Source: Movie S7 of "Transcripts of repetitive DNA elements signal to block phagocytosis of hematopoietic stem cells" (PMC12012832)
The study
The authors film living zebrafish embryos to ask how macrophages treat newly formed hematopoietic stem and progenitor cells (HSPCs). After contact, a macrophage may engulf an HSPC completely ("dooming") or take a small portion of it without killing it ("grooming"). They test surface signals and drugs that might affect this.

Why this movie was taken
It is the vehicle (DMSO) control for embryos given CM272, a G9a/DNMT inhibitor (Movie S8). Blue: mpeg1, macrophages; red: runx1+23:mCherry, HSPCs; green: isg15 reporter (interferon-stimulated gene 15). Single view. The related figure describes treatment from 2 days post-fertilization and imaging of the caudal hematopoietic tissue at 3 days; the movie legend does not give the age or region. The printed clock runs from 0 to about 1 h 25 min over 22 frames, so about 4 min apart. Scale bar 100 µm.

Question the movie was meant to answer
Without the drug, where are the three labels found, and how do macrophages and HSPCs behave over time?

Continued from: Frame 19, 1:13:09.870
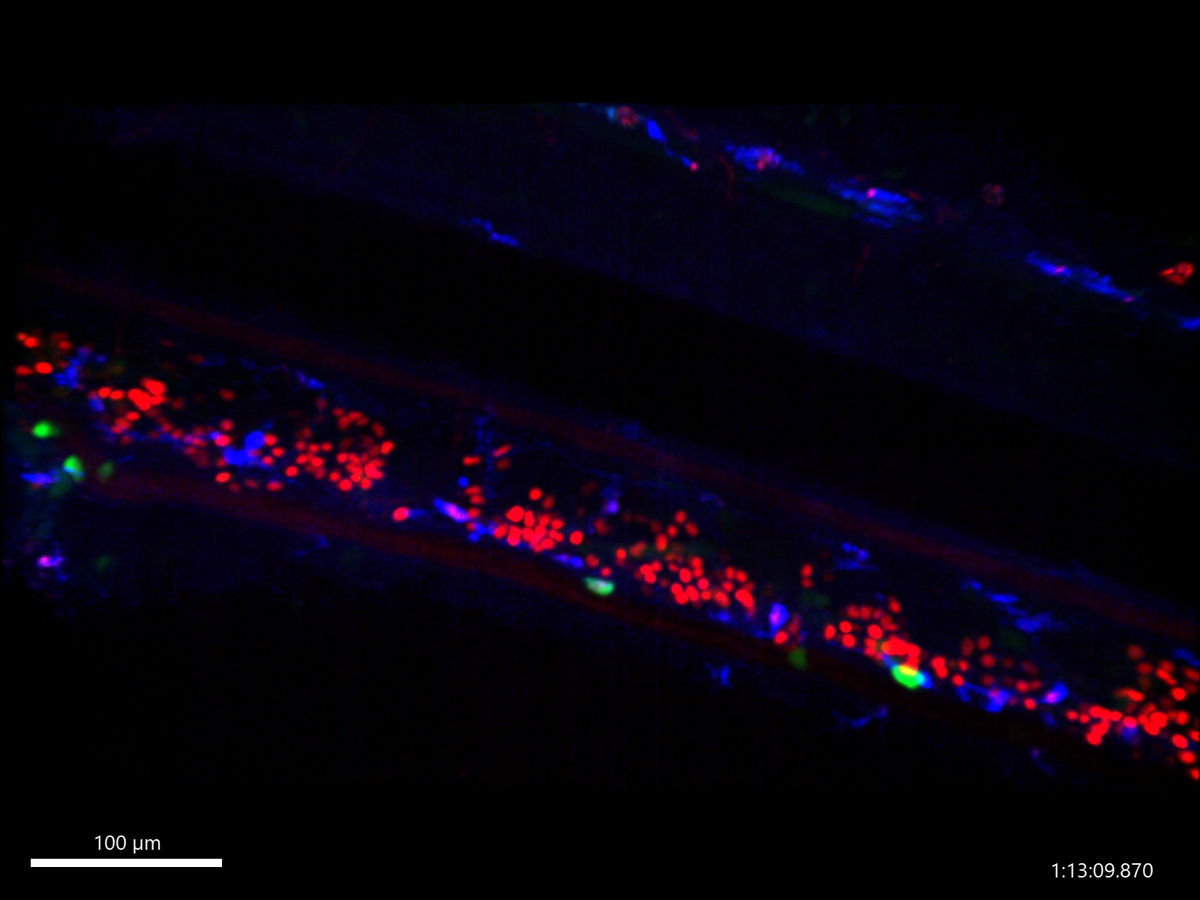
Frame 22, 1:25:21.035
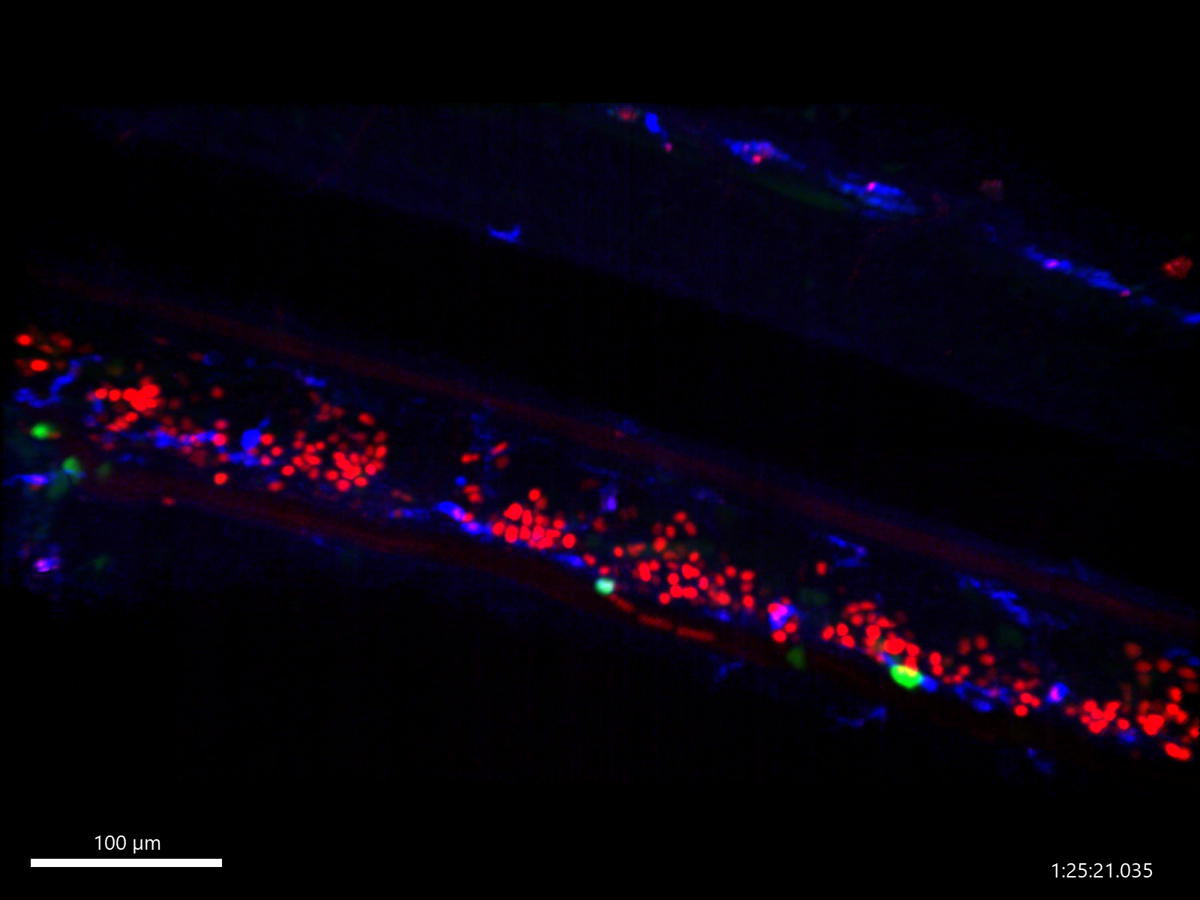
Macrophages end this control sequence still sampling a niche in which HSPCs both leave and arrive. The bright HSPC crawling beneath the rounded cluster is lost within four minutes, leaving a dim mCherry cell that was already there and small, weaker mCherry pieces nearby, as the macrophage it had crossed reaches into the space. Digestion would be slower, so it probably entered the blood or left the plane; its fate, and whether it was bitten, stays open.

The closest thing to an engulfment comes last. Between the posterior clusters, a bright HSPC leaves a cluster edge, touches a macrophage at 81 min and lies over its body at 85 min, about 7 µm per step, so the stronger mCherry there comes mainly from this arriving cell. One frame of overlap cannot tell contact from uptake.

Farther posterior, new bright mCherry cells appear beside a cargo-bearing macrophage and remain, perhaps lodging from circulation or dividing; streaks in the ventral vessel confirm flow. In the dorsal gap one of the two newcomers is no longer seen, so settling there was not secure.

The isg15 reporter never spreads. Fewer cells are bright than at the start because the anterior ventral tissue has faded from focus. One overlapping mpeg1 and mCherry rounds up, but most HSPCs show no detectable signal: the low baseline for comparison with CM272.

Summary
HSPCs lodge in clusters in the tail niche, almost certainly the caudal hematopoietic tissue, where blood brings and removes cells and macrophages sample those that stay. At 0 min the niche is well stocked and macrophages sit between and below the clusters. By 12 min an anterior macrophage extends a process about 50 µm toward HSPCs, and by 24 min it is drawing it back. Contacts form and dissolve within minutes. An HSPC that met a macrophage at about 36 min separates intact by 49 min, crawls across a second macrophage and emerges intact by 73 min, then is lost by 77 min, its fate unknown. A posterior overlap that looked like uptake at 49 min separates by 61 min, and another HSPC lies over a macrophage only in the final frame. A few macrophages keep mCherry spots through shape changes, probably carried cargo. Vessel streaks recur from about 4 min, showing flow, and a few mCherry cells come and go. Clusters persist throughout. The isg15 reporter switches on in no new cells; its bright cells fall from about six to three as ventral tissue fades from focus.

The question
The movie answers this partly. Location is clear: throughout, runx1+23:mCherry cells fill the ventral niche, mpeg1 macrophages lie among them and along the dorsal margin, and bright isg15 is confined to a few scattered cells, at least two overlapping or abutting macrophages. Most HSPCs show no detectable isg15. Behaviour is also clear in outline: macrophages remodel and make brief contacts while most HSPCs stay lodged. Grooming and dooming are not resolved, because a single view cannot separate uptake from overlap in depth; no complete engulfment is demonstrated. In earlier work 13% of HSPCs with prolonged contact were groomed and 13% doomed over 3 hours [PMC9524573], so few clear events would be expected in 85 min. Movie S8 shows many more bright isg15 objects, over thirty, but its display differs, so the drug's effect requires matched settings and counts from several embryos.

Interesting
1. Dorsal-margin macrophages, far from the niche, carry mCherry spots from 0 to 85 min. They might hold material from HSPCs or other mCherry cells, or contain autofluorescence. Confidence in uptake is low. Photoconverting niche HSPCs and imaging unlabelled siblings would separate these.

2. A cell overlapping isg15, mpeg1 and weak mCherry stays beside the ventral vessel throughout, changing shape and ending roughly 9 µm farther anterior, with the three signals moving together. It may be a macrophage with an interferon response that has ingested HSPC material; whether one causes the other is a guess. A brighter isg15 cell abuts an HSPC cluster. The overlap is fairly secure for the first. High-resolution stacks, sorting for interferon-response transcripts and blocking interferon receptors would test this.

3. HSPC residence seems to vary: clusters persist, yet one cell crawls about 21 µm from 36 to 73 min, roughly 0.6 µm per minute, before vanishing, and newcomers appear from 65 min. Macrophage contact might influence departure. Confidence is low, since focus could explain losses. Tracking single photoconverted HSPCs in 3D, with and without macrophages, would show it.

